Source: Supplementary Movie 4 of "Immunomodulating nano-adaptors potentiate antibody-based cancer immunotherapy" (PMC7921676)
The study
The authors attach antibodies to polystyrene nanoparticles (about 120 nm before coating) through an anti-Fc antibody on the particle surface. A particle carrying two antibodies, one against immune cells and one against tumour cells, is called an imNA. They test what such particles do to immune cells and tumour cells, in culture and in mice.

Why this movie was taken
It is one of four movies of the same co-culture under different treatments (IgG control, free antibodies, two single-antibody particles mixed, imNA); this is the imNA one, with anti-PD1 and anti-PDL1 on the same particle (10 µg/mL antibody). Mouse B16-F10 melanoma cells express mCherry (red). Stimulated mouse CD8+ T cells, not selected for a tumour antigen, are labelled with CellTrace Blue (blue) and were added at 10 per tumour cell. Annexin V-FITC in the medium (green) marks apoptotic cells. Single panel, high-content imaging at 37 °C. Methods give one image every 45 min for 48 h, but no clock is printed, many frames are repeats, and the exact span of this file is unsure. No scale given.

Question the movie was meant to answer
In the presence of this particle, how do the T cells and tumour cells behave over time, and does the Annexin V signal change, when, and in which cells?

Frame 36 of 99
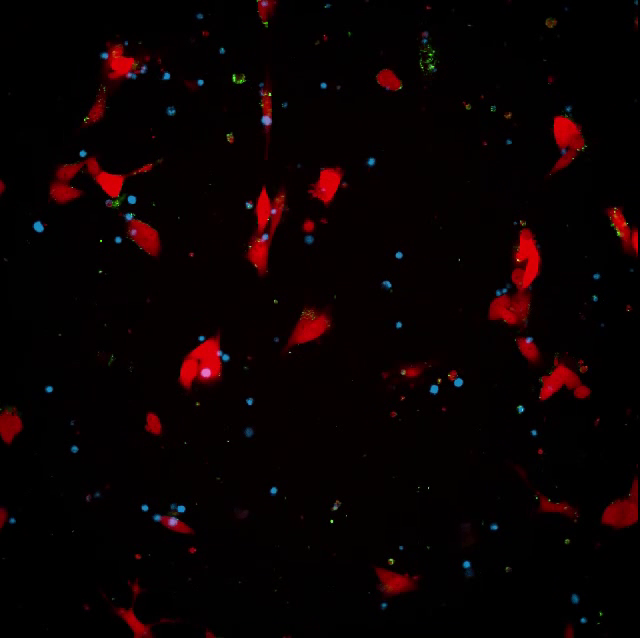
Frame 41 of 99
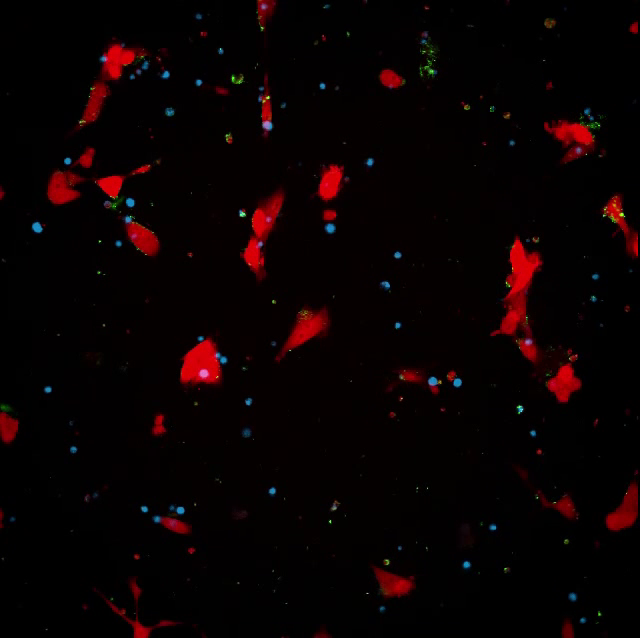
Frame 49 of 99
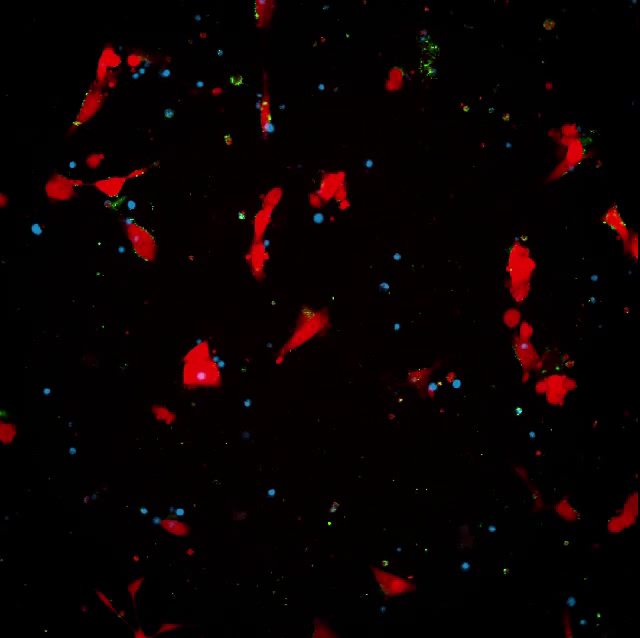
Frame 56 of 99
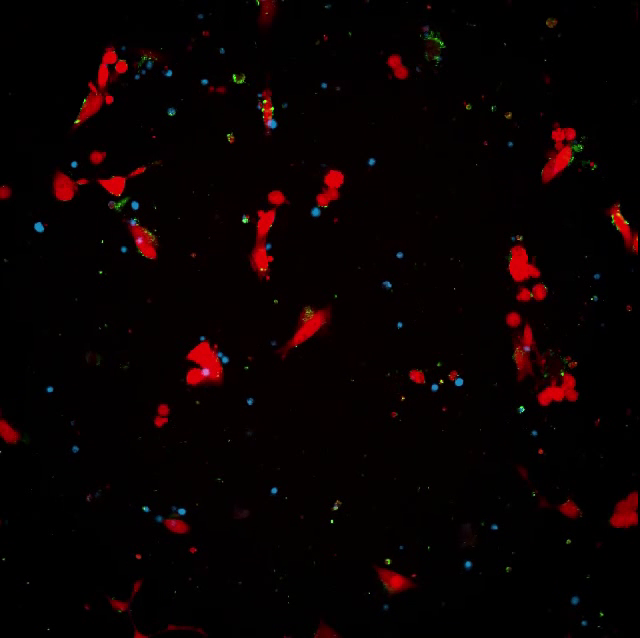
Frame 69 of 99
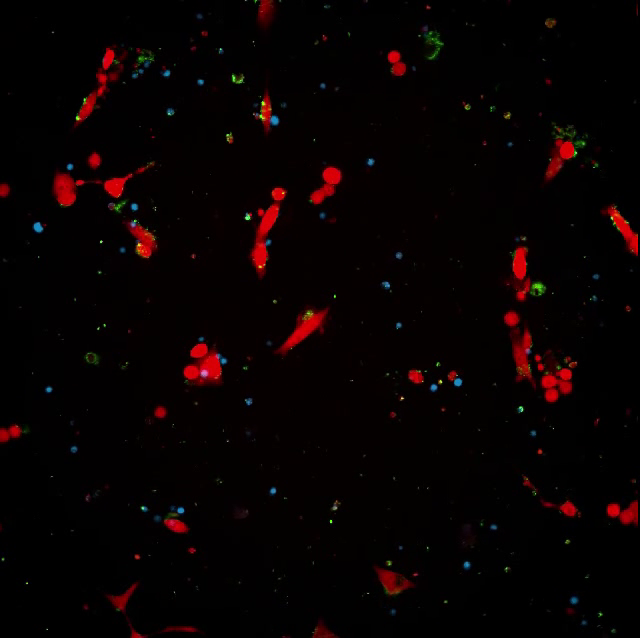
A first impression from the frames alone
A T cell may sit inside a melanoma cell and be lost when that cell ruptures (candidate cell-in-cell structure). Seen: a CellTrace disc stays within the mCherry outline from about frame 34 to 93. It stays there as the cluster contracts, splits into separate bodies and shrinks to one ball, while other T cells remain visibly outside at the edge. At frame 96 the ball has lost mCherry and become an Annexin V ring. No distinct CellTrace disc is evident inside it, although the edge T cells remain. Known: lymphocytes can enter other cells (emperipolesis, entosis). Inference: a T cell lying on top should become easier to see once mCherry is gone, so its loss together with the host is more expected of an internalised or tightly wrapped T cell. Faded CellTrace or a T cell carried off at rupture would look the same.

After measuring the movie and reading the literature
Overlying T cell still visible after melanoma rupture
One T cell lies over a dying melanoma cell; it dims unusually fast before the tumour cell ruptures but a faint trace remains afterwards, so it is not lost at the rupture, and this flat movie cannot show whether it was inside the cell or on its surface.

The missing test comes first: only optical sections or outside-only staining could say whether this T cell was inside its host, and neither exists. Everything below concerns 1 T cell on 1 tumour cell in 1 movie.

A killer T cell within the outline of a tumour cell may be inside it or merely over or under it. The first reader favoured the inside because the T cell seemed to vanish when its host burst. The stay within the outline is real; the vanishing is not confirmed.

The T cell comes in from the margin of a melanoma cluster and lies within its outline from about frames 31-34. The cluster breaks into bodies, and the last ball loses mCherry at frame 94 and is an Annexin V ring by frame 96. Late on, the T cell lies at the blurred edge of the ball: about half of it overlies weak red at frames 74-79, though at most 18% lies over very weak red. This suggests a surface position without proving it.

Its blue signal falls from 161 to 74 between frames 79 and 91, before rupture, then stays at 69, 79 and 68. After rupture it is 80 and 72 at frames 96 and 99, against medians of 31 and 30 for 55 and 50 other Annexin V objects, so a T cell residue remains; the few brighter objects include tracked T cells. Bleed-through could hide a further partial fall. The cell looks lost mainly because a dim blue object lies under a bright green ring.

One measurement goes against a plain reading. At frames 79-91 this T cell dims more than all 33 others tracked (0.48 against a median of 0.95); over frames 49-99, 8 of 33 dim as much or more. Rapid dimming could mean T cell death, defocus or wrapping by the host; the movie cannot separate these.

T cells ringed by red also occur in all 3 other movies, including IgG and free antibodies, so the appearance is not special to the particle. Their depth is unknown, and rupture was not tested there.

The paper illustrates this event. Fig. 3l is this cluster at 16, 33, 40 and 42 h, with an arrow on this T cell in all 4 panels, including over the Annexin V ring. The authors use it to show contact leading to apoptosis; the passages found claim no entry.

Killing from within and death of the inner killer cell are published with imaged enclosure (PMC9016064; PMC3824662). I put contact seen in projection at about 80%, wrapping or entry at about 17%. What remains new is a fading curve of one cell, which is of little interest alone.

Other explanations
1. T cell partly wrapped or internalised, perhaps dying inside. For: long stay in the outline; steepest dimming of 34 tracked T cells at f79-91; published precedent in other cell pairs. Against: late position on the blurred host edge; overlays also in control wells, whose depth is equally unknown. Residue after rupture does not exclude it. About 17%.
2. T cell released or destroyed abruptly at rupture. For: composite looks empty at f96; bleed-through may hide a partial fall. Against: fall mostly earlier; site 80/72 against median 31/30 for other green objects. About 3%.
3. Why it looks lost in the composite (separate question): dim blue under a bright green ring; likely.
4. Bleaching alone as the cause of dimming: rejected, because cells in the same field fade unequally (one went 194 to 189) and this one fastest at f79-91. Defocus or T cell death remain possible; not separable.

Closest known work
PMC7921676 (source, opened): same cell and event in Fig. 3l; does not claim entry. Nothing in the event itself is new; only the fading measurement is added.
PMC9016064 (opened at passages): NK92MI cells inside liver cancer cells kill the host from within; similar host death, but other cells and imaged enclosure. Its introduction cites melanoma cannibalism of live T lymphocytes (primary paper not read; not found).
PMC3824662 (opened at passages): CD8+ T, NK and other killer cells inside MCF7 die by granzyme B reuptake, with optical sections; enclosure not shown here.
PMC9489212 (opened at passages): B16-F10 cell-in-cell under T cell attack, but tumour cell in tumour cell.
PMC6991671 (abstract only): CD8+ T cell emperipolesis in bile-duct cells.

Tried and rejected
My own first claim that the disc fades as slowly as its neighbours: rejected on ranking 34 tracked T cells. Red-channel void as a test for a vacuole: near-saturated mCherry, and control movies are composited differently. Overlay rates as a treatment effect: one field each, different display, repeated frames of the same cells. Co-movement with the host: centroid shifts with loss of red mass. Other T cells over hosts that rupture, as comparison: only 2 other tracks pass over clear red, (266,243) and (524,346); the first is marginal and the second reaches red only after f49 with an uncertain track, so no usable comparison. Tracker frames before f16 and f29 unreliable and unused.

